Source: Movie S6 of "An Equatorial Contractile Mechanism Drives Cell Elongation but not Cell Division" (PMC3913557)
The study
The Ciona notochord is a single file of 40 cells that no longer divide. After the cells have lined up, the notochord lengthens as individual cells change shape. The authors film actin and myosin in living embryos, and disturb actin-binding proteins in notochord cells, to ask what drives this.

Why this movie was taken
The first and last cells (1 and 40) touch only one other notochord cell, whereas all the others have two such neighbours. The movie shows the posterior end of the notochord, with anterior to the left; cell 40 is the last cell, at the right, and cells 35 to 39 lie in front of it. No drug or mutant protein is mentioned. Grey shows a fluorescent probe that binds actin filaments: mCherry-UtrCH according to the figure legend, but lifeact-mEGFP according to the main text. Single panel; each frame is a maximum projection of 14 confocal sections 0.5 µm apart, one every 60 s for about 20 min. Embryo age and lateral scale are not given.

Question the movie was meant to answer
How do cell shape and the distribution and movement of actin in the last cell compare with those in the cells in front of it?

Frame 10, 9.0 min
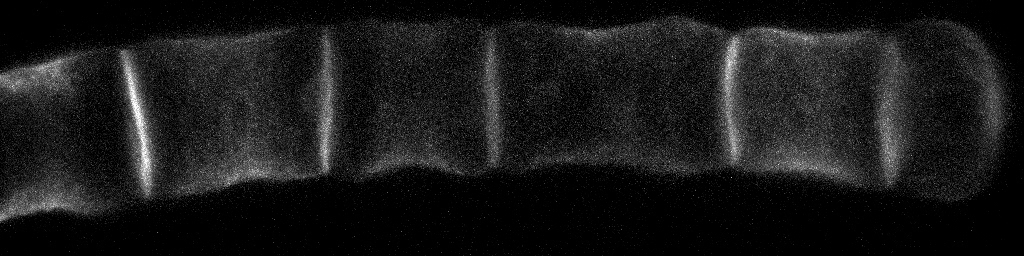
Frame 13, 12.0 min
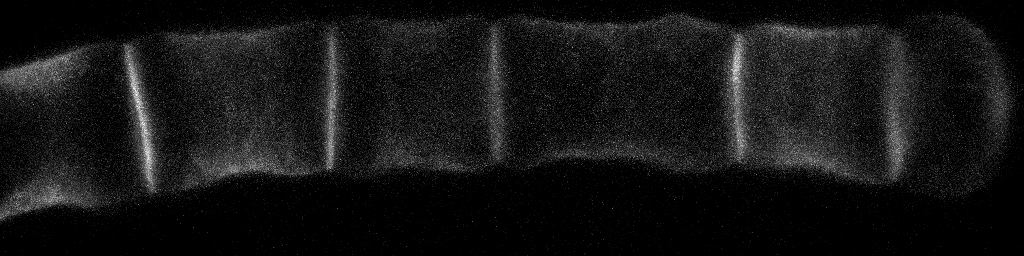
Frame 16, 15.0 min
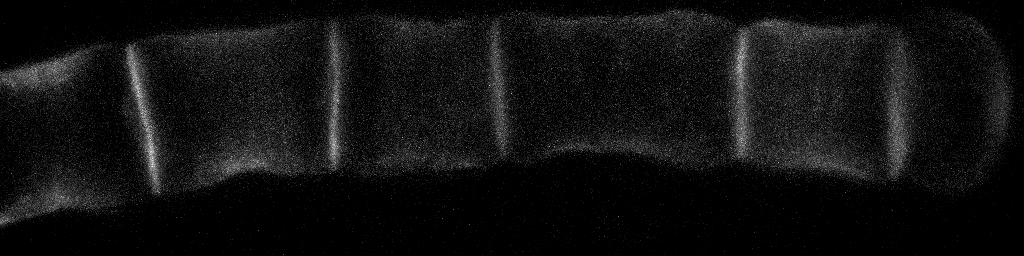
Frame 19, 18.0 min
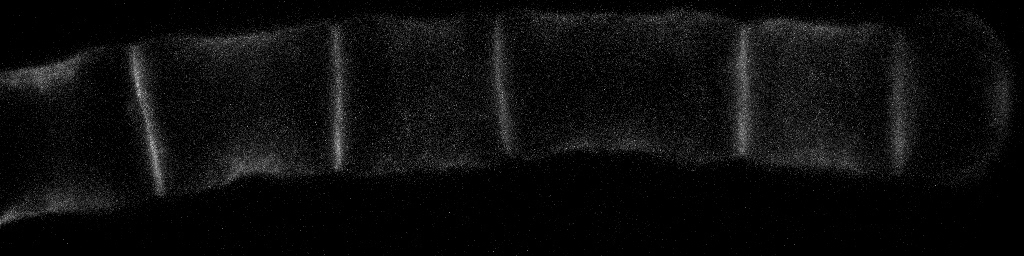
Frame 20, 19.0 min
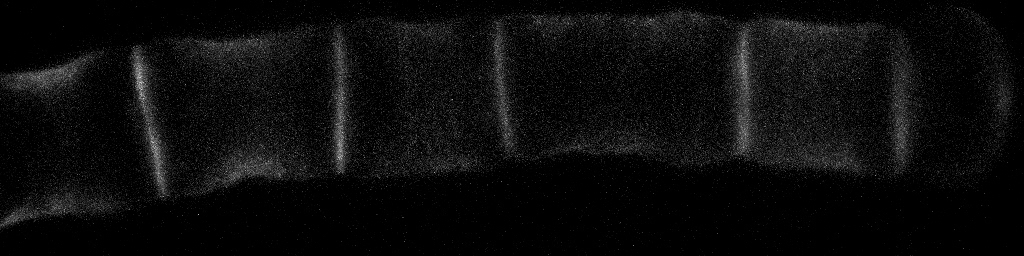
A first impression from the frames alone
Lateral actin and inward dip seem to pass from cell 37 to cell 38, then the shared junction's rim moves toward cell 38. Cell 37 has an actin-lined dip on the concave side at about 8-10 min. It relaxes as cell 38 gathers actin along the same side from about 11 min. From about 12-14 min, only the concave-side edge of the 37/38 junction moves posteriorly, tilting a junction at the crown of the arch, where simple bending predicts an upright one. By 16-19 min cell 37 is slightly longer, and cell 38 slightly shorter, on that side than on the other. Inference: one-sided cortical tensions in neighbours may compete, with cell 38 pulling the rim once cell 37 relaxes. If so, the band would act as local sectors coupled across the junction instead of as independent rings. This is one event in one embryo.

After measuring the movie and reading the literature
A one-sided dip fades; one cell border tilts
In one living sea squirt notochord, a dent on one side of one cell deepened and vanished within about 15 minutes and the border with the next cell then tilted by about three degrees, but the tests available do not show what turned the border.

Each notochord cell of Ciona carries an actin band round its waist. In this movie the band does not behave alike on both sides of a cell. On the concave side of the bent row, cell 37 forms an actin-rich dip that is deepest at 9 min and gone by about 13-15 min. The ratio of actin on its two sides, which is insensitive to bleaching, rises from 0.9 to 1.6 and returns to about 1.0-1.1 in step. A weaker rise and fall occurs in cell 39, so 2 of 4 cells show it on the concave side and 0 of 4 on the convex side.

The junction between cells 37 and 38 then tilts by about 3 degrees, roughly ten times the tracking error, mainly after 14 min; a synthetic tilt on a dimmed frame is recovered. It is real in the projection.

What turns it is not settled. No stack, myosin signal or cutting experiment is available. Nothing clearly passes to cell 38: its dip is present from the first frame, and its actin rises slowly on both sides. The concave rim moves alone only in image coordinates. Relative to the flanking junctions the convex rim shifts about 5 px, while the concave rim returns to its start. Cell 37 does not lengthen on its concave side. These results count against a simple pull on the concave rim.

Other results favour a part for cell 38. Its two ends converge by 4.5 degrees on the concave side, while cell 37 changes by 1.6 the other way. My own simpler account, that a junction follows the opposite sideways shifts of its two cells, holds at 37/38 and 38/39 but has the wrong sign at 36/37. A small roll of the embryo also remains possible, since the junction line thins as it tilts.

The source paper does not discuss these cells in the passages read. It describes frequent local basal contractions and links them to lengthwise movement of a cell's end; its statement that the constriction shows no relaxation is qualified by this local event. A recent preprint shows sections of the same ring repeatedly tearing, contracting and repairing. Local sectors are therefore already known. What remains is one tilting junction in one embryo, with 1 of 8 junctions in two short movies rotating in a comparable way.

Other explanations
(a) The reader's idea, narrowed: cell 38 shortens on its concave side and draws the junction round (about 25%; raised after). For: cell 38's ends converge by 4.5 deg, mostly after frame 15; its concave side shortens 243 to 237 px; its relative actin is up about 25%; the actin side-difference between 38 and 37 goes with tilt (r 0.70-0.76). Against: cell 37's concave side does not lengthen; the concave rim has no net shift relative to neighbours; cell 38's actin rise is gradual and on both sides; at 36/37 the same actin measure has the opposite sign (-0.73).
(b) Out-of-plane roll or focal drift of a thin slab (about 20%). For: the 37/38 line narrows as it tilts; other lines sharpen; the row moves. Against: a rise and fall in one cell on one side, and unequal junction rotation.
(c) Outside force from bending, muscle or mounting (about 15%). For: all clear dips are on the concave side, in more than one cell, and cells 37 and 39 peak within about a minute of each other; 35/36 rotates by 6 deg. Against: cells 36 and 38 do not share the timing.
(d) Bleaching or tracking error for the tilt: excluded.

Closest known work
Nearest: PMC13042197 (2026 preprint, opened). Same: sections of the notochord's basal ring repeatedly tear, contract inward and are repaired (0.35 per min, 16-18 hpf; also with utrophin and MS-222), so the ring acts as local sectors. Differs: it concerns membrane transport to the lumen; passages read do not treat neighbours or junction tilt.
PMC3913557 (source, opened): local basal contraction linked to lengthwise movement of the cell end; no junction rotation.
PMC4612727 (opened in passages): ring position from contractility against anterior polarity, in a one-dimensional model where neighbours are a boundary stress; no sectors.
Work on tail bending by unequal notochord contractility is recalled but was not found; a lead only.
Left as new: one junction that tilts after a neighbour's one-sided dip relaxes, in one embryo.

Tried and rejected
A general rule that junction tilt follows the opposite sideways shifts of its two cells: 2 of 3 junctions for, 1 against. Normalising cortical actin by whole-frame brightness made nearly every cortex appear to gain; replaced by same-cell side ratios and neighbour references. A first outline threshold tied to column brightness biased dips negative; replaced by a per-frame level at two settings. An axis through junction midpoints did not account for the tilt. Movies S3, S4 (single cells) and S8 (mutant) cannot test coupling between normal neighbours.

